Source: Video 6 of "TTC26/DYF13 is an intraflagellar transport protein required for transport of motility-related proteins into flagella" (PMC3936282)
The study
The authors examine what TTC26/DYF13, a conserved protein of cilia and flagella, does in cultured mouse cells, zebrafish embryos and the single-celled green alga Chlamydomonas reinhardtii, which swims with two flagella. In the alga they compare wild-type cells with a mutant in the DYF13 gene.

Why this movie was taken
It is the wild-type reference for a companion movie of a dyf13 mutant cell, filmed the same way; the label in the frames reads "Control". It shows live, unstained C. reinhardtii in a single panel by differential interference contrast (DIC), on an inverted microscope with a 40× objective and a high-speed camera. There is no fluorescent marker; grey levels are optical contrast only. Images were taken at 1000 frames per second, so 1 ms apart, for 0.16 s in total (160 frames); playback is at 20 frames per second, 1/50 of real speed. No scale bar or clock is visible in the frames supplied, and the pixel size is not stated.

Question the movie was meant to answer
How do the flagella of a wild-type cell move, and how does the cell travel, over this short time?

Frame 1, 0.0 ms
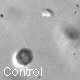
The subject is a wild-type *Chlamydomonas* cell, a green alga typically about 10 µm across, pulled through water by two flagella rooted side by side at its anterior pole. Within each flagellum, dynein motors slide the microtubule doublets of the axoneme past one another, and structural constraints turn the sliding into bending. In other work on wild-type cells, the pair usually beats as a breaststroke at roughly 50-60 Hz (PMC7300311, PMC7617974): extended flagella sweep backward in the power stroke, then fold and return close to the body. At this scale viscosity abolishes coasting, so the body should advance in the power stroke and slip back somewhat in recovery. The 160 ms recorded should cover about eight to ten beats, a reference for how losing DYF13, itself a protein of the intraflagellar transport machinery (PMC3957579), alters the beat.

At this instant the cell has a compact, rounded body with granular contents, probably chloroplast and other organelles. A thin, faint flagellum leaves its margin and extends outward with a slight curve, so the anterior pole probably lies there. The second flagellum cannot be traced with confidence; it may be out of focus or overlapping. One frame establishes neither stroke phase nor swimming. The blurred body nearby is probably another cell outside the focal plane.

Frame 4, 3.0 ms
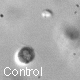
The cell is in a power stroke: its extended flagellum sweeps backward against the water, and the body is driven forward. From its root at the anterior margin, the flagellum swings roughly 45° in 3 ms, from pointing ahead and outward, through broadside near 2 ms, to lying back over the cell's flank, and it stays fairly straight. Dyneins are probably sliding doublets so that bending concentrates near the base, leaving a long shaft broadside to the flow, where drag is greatest.

Over the same 3 ms the body advances steadily toward the flagellar end by about one-sixth of its diameter, so it moves in step with the sweep. The nearby dark specks stay put, but they may be stuck to glass or optics and so do not by themselves rule out drift. If the cell is about 10 µm wide, its speed is near 0.5 mm/s, an instantaneous value that a recovery stroke would lower on average. This supports the anterior pole inferred earlier. A very faint line on the opposite flank may be the second flagellum, but synchrony cannot yet be judged.

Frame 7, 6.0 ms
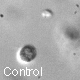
The cell is still in its power stroke but appears to be approaching its end: the body keeps advancing along the same anterior-leading path, by roughly another one-sixth of its diameter, with progressively shorter steps each millisecond. The last step is around a quarter shorter than the first, though each is small enough for this figure to be rough. Because inertia is negligible at this scale, the slowing should directly reflect falling thrust. The flagella are probably swept back along the flanks, where further bending pushes less water rearward.

The flagellum seen lying back over the flank at 3 ms fades from view and cannot be traced reliably by 6 ms. It may now lie close to the body, be hidden by the bright edge contrast, or have left the focal plane, so recovery cannot be claimed yet. The body has not slipped backward, and its granular contents and dark posterior bump keep nearly the same orientation, so any turning or rolling is slight.

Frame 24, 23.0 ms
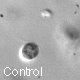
The cell completes a recovery stroke and starts its next power stroke. Forward motion stalls at about 8 ms, then the body slips back by roughly one-seventh of its diameter until about 16 ms, as expected where viscosity prevents coasting. Meanwhile, a tight hook rises on each side of the anterior pole, both present by about 10 ms, and the pair widens and unfolds forward. Dynein activity has probably switched to the opposing doublets while a bend travels toward the tip, drawing the shaft lengthwise through the water with little drag.

By 20 ms the clearer flagellum is long and nearly straight; it passes broadside at about 21 ms and by 23 ms has swept toward the flank, and the body has regained about one-third of a diameter in 6 ms. The two hooks stay nearly mirror-image from about 10 to 15 ms, so the flagella recover together, supporting a breaststroke.

Broadside at about 2 and again at 21 ms gives a period near 19 ms, or about 53 Hz. Net progress between those matched poses is 0.29 of a diameter, near 0.15 mm/s for a 10 µm cell.

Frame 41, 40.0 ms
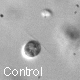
The cell completes a second recovery and is now in mid power stroke, with both flagella clearly visible and beating as a breaststroke. Advance ends near 27 ms, then the body slips back by roughly one-eighth of its diameter until about 35 ms. During that slip, two hooks emerge on either side of the anterior pole within about 2 ms of each other and unfold outward, matching at 32 ms. This is as expected if bends travel toward both tips together.

By 37 ms both flagella reach forward; by 40 ms each has swung outward by roughly 35-50°, leaving two nearly straight shafts at or just past broadside to the path. The body then surges forward by about one-sixth of its diameter in 3 ms. Matching sweeps cancel sideways forces and turning, so the cell holds its heading. Other work credits a mechanical link between the flagella with keeping the pair in step (PMC11098555); body movement may also help, but the frames report neither.

The broadside pose comes at about 39 ms, against 21 ms one beat before, so the period is near 18-19 ms, about 54 Hz.

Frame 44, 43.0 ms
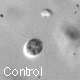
The cell is in the later part of its power stroke, with both flagella past broadside and sweeping back along its flanks. Each has swung only about another 20-25° by 42-43 ms, slower than the 45° swing just before. The body still advances about one-sixth of its diameter in 3 ms, with a hint of slowing after the first millisecond. Thrust is probably falling because the more the shafts align with the path, the less water they push rearward.

The two flagella keep nearly mirror-image angles about the swimming axis, and the internal granules hold their orientation, so the stroke still balances sideways forces. The more visible flagellum is gently curved at 42 ms, its outer part trailing the base, probably because viscous drag resists the shaft while dyneins drive it from the base. The other nearly fades beside the flank by 43 ms, supporting the earlier guess about where the flagella lay at 6 ms. Neither has begun a visible recovery bend.

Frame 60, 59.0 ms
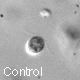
The cell completes a third recovery and is late in its next power stroke, and both flagella show the recovery bend moving from base to tip. At 46 ms each flagellum curls forward near its root, while the outer shaft of one still appears to trail back along the flank. By 48 ms both hooks are larger, and by 51 ms they stand well ahead of the anterior pole. Dynein activity probably switches sides near the base first and spreads outward, so each shaft unrolls forward close to its own length.

The body slips back about one-seventh of its diameter from 45 ms to 53 ms. The flagella then reach forward at about 65° either side of the path at 55 ms, pass broadside at 57 ms and curve back toward the flanks by 59 ms, as the body regains about a quarter diameter in 5 ms and moves fastest just after broadside.

The broadside pose at 57 ms follows that at 39 ms by about 18 ms, or 55 Hz, and the body's turnarounds give the same interval, so the rhythm is unchanged. The sweeps remain nearly mirror-image and the heading is steady.

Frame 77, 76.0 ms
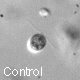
The cell runs one more full cycle: it finishes the power stroke, recovers, and is mid-stroke again by 76 ms. The body gains a last eighth of a diameter by 62 ms, when neither flagellum can be traced clearly. It reverses at about 63 ms as small hooks begin to rise beside the anterior pole, then slips back, about one-sixth of a diameter in all by 71 ms. The hooks widen into broad arcs ahead of the cell, as expected if the recovery bend is moving toward the tip.

Between 70 and 73 ms the flagella straighten, reaching forward about 45-50° either side of the path at 72 ms. They pass broadside at about 75 ms, almost in line with each other, and the body surges one-sixth of a diameter from 73 to 76 ms. Most thrust therefore again comes in this brief phase, while heading stays steady.

The broadside pose returns about 18 ms after that at 57 ms, and two beats since 39 ms average 18 ms, near 55 Hz, so the rhythm is steady from beat to beat.

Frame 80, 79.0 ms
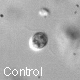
The cell is in the later part of its power stroke, and both flagella are bending as they sweep back. Nearly straight and just past broadside at 76 ms, each turns its inner part roughly 40° rearward by 79 ms, while the outer part lags and still points more to the side. The curve develops on both flanks, so the pair remains nearly mirror-image and the granules keep their orientation. Dyneins probably bend the shaft mostly near its base while viscous drag holds back the faster-moving outer part. A recovery bend would instead curl the base forward, and none is visible yet.

The body advances another one-sixth of its diameter, about 0.5 mm/s for a 10 µm cell, but its steps shorten: the last millisecond gains about a fifth less than the first. Thrust has therefore begun to fall as the flagella pass beyond broadside. The pose resembles that at 42-43 ms, two beats earlier, which supports a period near 18 ms.

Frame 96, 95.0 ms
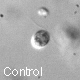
The cell completes another recovery and returns to mid power stroke, showing the recovery bend travelling along a flagellum. After a last small advance to 82 ms, a tight hook rises beside the anterior pole. By 87 ms it has become a wider arc farther ahead, and by 90 ms the inner shaft reaches forward while only the outer part still turns sideways. This base-to-tip order supports dynein switching that starts proximally and spreads outward. The body slips back about one-seventh of its diameter by 89 ms.

Both flagella then open from roughly 35° either side of the path at 90 ms to 65-70° at 92 ms and broadside at about 94 ms, driving the body forward about a quarter diameter. Three beats since the broadside pose at 39 ms average about 18 ms, near 55 Hz, so the rhythm is holding.

A small body beside one flagellum moves slightly away during the sweep, after staying almost still in the recovery; flow from the beat has probably pushed it.

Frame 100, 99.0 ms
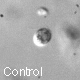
The cell is finishing its power stroke, and thrust is falling as its flagella sweep past broadside. The clearer flagellum turns its inner part roughly 35-40° rearward in 4 ms, while the outer part trails, so the shaft curves by 97 ms and lies well back toward the flank by 99 ms. This again fits dynein-driven bending near the base, with viscous drag holding back the outer shaft. The other flagellum is fainter but stays nearly mirror-image, curving back along its own flank at 95-97 ms, so the pair is still in step late in the stroke.

The body gains nearly one-fifth of its diameter. Its steps shorten steadily, and the last is roughly 40% as long as the first. With negligible inertia, this braking should track the loss of thrust almost immediately: as the shafts turn parallel to the path, they push less water rearward. Granules move with the body without obvious rotation, so heading is steady. No recovery hook or backward slip is visible yet.

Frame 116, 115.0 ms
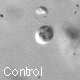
The cell completes another recovery and drives well into its next power stroke, giving a clear view of the switch from drag to thrust. A small hook rises beside the anterior pole by 102 ms and widens by 104 ms, while the body slips back about one-seventh of its diameter by 108 ms. By 110 ms one flagellum reaches forward, about 45° from the path, and the slip has just reversed. It then swings to about 70° by 112 ms, passes broadside at 113 ms, and by 115 ms its outer shaft lags behind the base, probably held back by viscous drag. The body gains about 0.3 of a diameter from 110 to 115 ms. The second flagellum is fainter, but it reaches out on the other side at 111-112 ms and also curves back by 115 ms, so the breaststroke continues.

This curved pose matches 79 and 97 ms, so the beat holds near 18 ms, about 55 Hz.

The small body ahead shifts aside as the flagellum sweeps toward it, probably pushed by flow or contact. A speck beside it never moves and may be stuck to glass or optics.

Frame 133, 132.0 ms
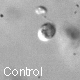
The cell finishes one power stroke, recovers, and is mid-stroke again by 132 ms, with most of the advance packed into the broadside sweep. The flagellum lies farther back by 118 ms as the body gains its last tenth of a diameter. A small hook rises at the anterior by 121 ms, then widens and moves ahead until 126 ms, while the body slips back about one-eighth of its diameter. This again fits dynein switching that starts near the base.

By 129 ms the shaft is nearly straight, about 60° from the path; by 132 ms it is at or just past broadside. The body gains about one-sixth of a diameter in those 3 ms, more than twice its gain in the previous 3 ms, as expected when the shaft turns broadside and drag on it peaks. Five beats since 40 ms average about 18 ms, near 54 Hz.

The second flagellum, last seen curving back near 117 ms, cannot be traced in this recovery or the new sweep. Slow rolling may have tilted the beat plane, focus may have shifted, or the blurred neighbour it would sweep across may hide it, so symmetry is untested here.

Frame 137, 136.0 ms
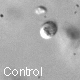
The cell is in the second half of its power stroke, and thrust fades as the traceable flagellum turns from broadside toward the flank. From 132 to 134 ms the shaft swings about 30° rearward, closing on the margin of the cell body. At 135 ms the outer part trails the inner part by roughly 20°, and by 136 ms the flagellum almost disappears. The lagging curve again fits dynein-driven bending near the base, with viscous drag holding back the outer shaft.

The body gains nearly one-fifth of its diameter. Its first 1 ms step is the largest and its last only about 40% as long, so the slowing repeats that at 99 ms, as expected when speed tracks thrust without inertia. The granules keep their orientation, so heading is steady. No recovery hook or backward slip is visible yet, and the second flagellum remains untraceable.

The speck stays put even as the flagellum's path crosses it, so it probably lies outside the beat plane or is fixed to glass or optics.

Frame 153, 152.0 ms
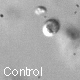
The cell completes another recovery and drives through most of its next power stroke. The body turns back at about 137 ms, and a small hook has risen beside the anterior pole by 139 ms. By 141 ms this is a broader arc, as expected if the recovery bend moves toward the tip, and the body slips back about one-seventh of its diameter by 144 ms. The flagellum then straightens, about 60° from the path at 147 ms and broadside at 149 ms. The body regains about 0.35 of a diameter from 144 to 152 ms, with speed more than doubling after 147 ms as the shaft turns broadside.

By 152 ms the flagellum is untraceable, probably swept toward the flank. Six beats since 40 ms average about 18 ms, near 55 Hz.

From the low point of the previous slip, at 126 ms, to this one at 144 ms, the cell nets about 0.27 of a diameter, near 0.15 mm/s for a 10 µm cell. The nearby small body again shifts slightly during the sweep, probably pushed by flow. Symmetry remains untestable.

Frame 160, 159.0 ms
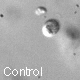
The cell ends its power stroke and begins another recovery, so the movie closes with the body slipping backward. It gains only about 5% of its diameter to 154 ms, stalls by 155 ms, then retreats about one-twelfth of a diameter by 159 ms, faster each millisecond. Meanwhile a faint hook rises beside the anterior pole and widens into an arc, as expected if dynein switching starts near the base and spreads outward. The slip grows as this arc enlarges, probably because the unfolding flagellum pushes water forward while rearward thrust is gone.

Comparable hooks rose at about 102, 121 and 139 ms and return here near 157 ms, again giving about 18 ms, or 55 Hz. The cell thus ran nearly nine steady beats, moving roughly three steps forward and one back on a steady heading. Earlier cycles showed the paired breaststroke; with only one flagellum traceable now, late synchrony remains unproven.

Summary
The wild-type cell swims by beating two anterior flagella in a breaststroke. Known axonemal mechanics, not resolved here, explain the beat: dyneins slide doublets, and restraints turn sliding into bending. In each cycle, extended shafts sweep backward and push the cell forward (about 0-6, 37-43, 73-79 and 110-115 ms). Hooks then rise beside the anterior pole and unfold forward while the body slips back (about 45-53, 63-71, 100-108 and 155-159 ms). The body has almost no inertia, so it reverses within milliseconds as thrust gives way to drag.

The cell ran nearly nine beats averaging 18.3 ms, or about 55 Hz, and single beats stayed within about 1 ms of that. Each power stroke gains about 0.43 of a diameter and each recovery loses about 0.14, so the cell moves roughly three steps forward and one back and nets about 0.28 diameter per beat. In all it travelled about 2.5 diameters on a nearly straight path, near 0.16 mm/s if it is 10 µm wide.

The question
For this cell, the movie answers the question clearly for travel and mostly for flagellar motion. The flagella make a near-mirror-image breaststroke: 39-40 ms shows both shafts broadside, 79 ms shows both swept back, and 46-48 ms shows paired recovery hooks. The surge and slip repeat with the beat, as around 102-115 and 152-159 ms, and the travel direction holds within a few degrees.

Both flagella can be followed in most strokes from about 10 to 117 ms; they reach broadside within about 1 ms of each other, and afterward only one is traceable. Absolute speed depends on an assumed cell size. One control cell gives no measure of population variation. The companion dyf13 cell, tracked the same way, advances only about 0.4 of a diameter in the same time, with cycles near 45 ms, but it too is a single cell.

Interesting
1. The cell may be rolling slowly. Its granules hold steady within a stroke, but their pattern differs between 0, 79 and 159 ms, and one flagellum fades late. Other work reports wild-type cells rolling 1-2 times per second (PMC7617974), which would tilt the beat plane. Confidence is low to moderate: the granules do not drift steadily across the body, and its edge contrast changes in a way that a focus change could also produce. Two-plane imaging or tracking the eyespot would test it.

2. The small body ahead moved about 0.4 diameter aside, mostly between 40 and 115 ms. It moved mainly during the power strokes and paused or recoiled slightly in recovery, so flow or contact from the flagella probably pushed it. Confidence is fairly high, because a drifting or self-propelled cell would not be expected to follow this beat. Specks fixed to glass or optics cannot show the flow; tracer beads would map it.

3. The flagella are nearly straight at broadside (40 ms) but curve later in the power stroke (79, 115 ms). I attributed this to drag on the outer shaft, but active bending could also produce it. The curve is certain, its cause is not. Raising the viscosity and tracing curvature along the shaft would help separate them.

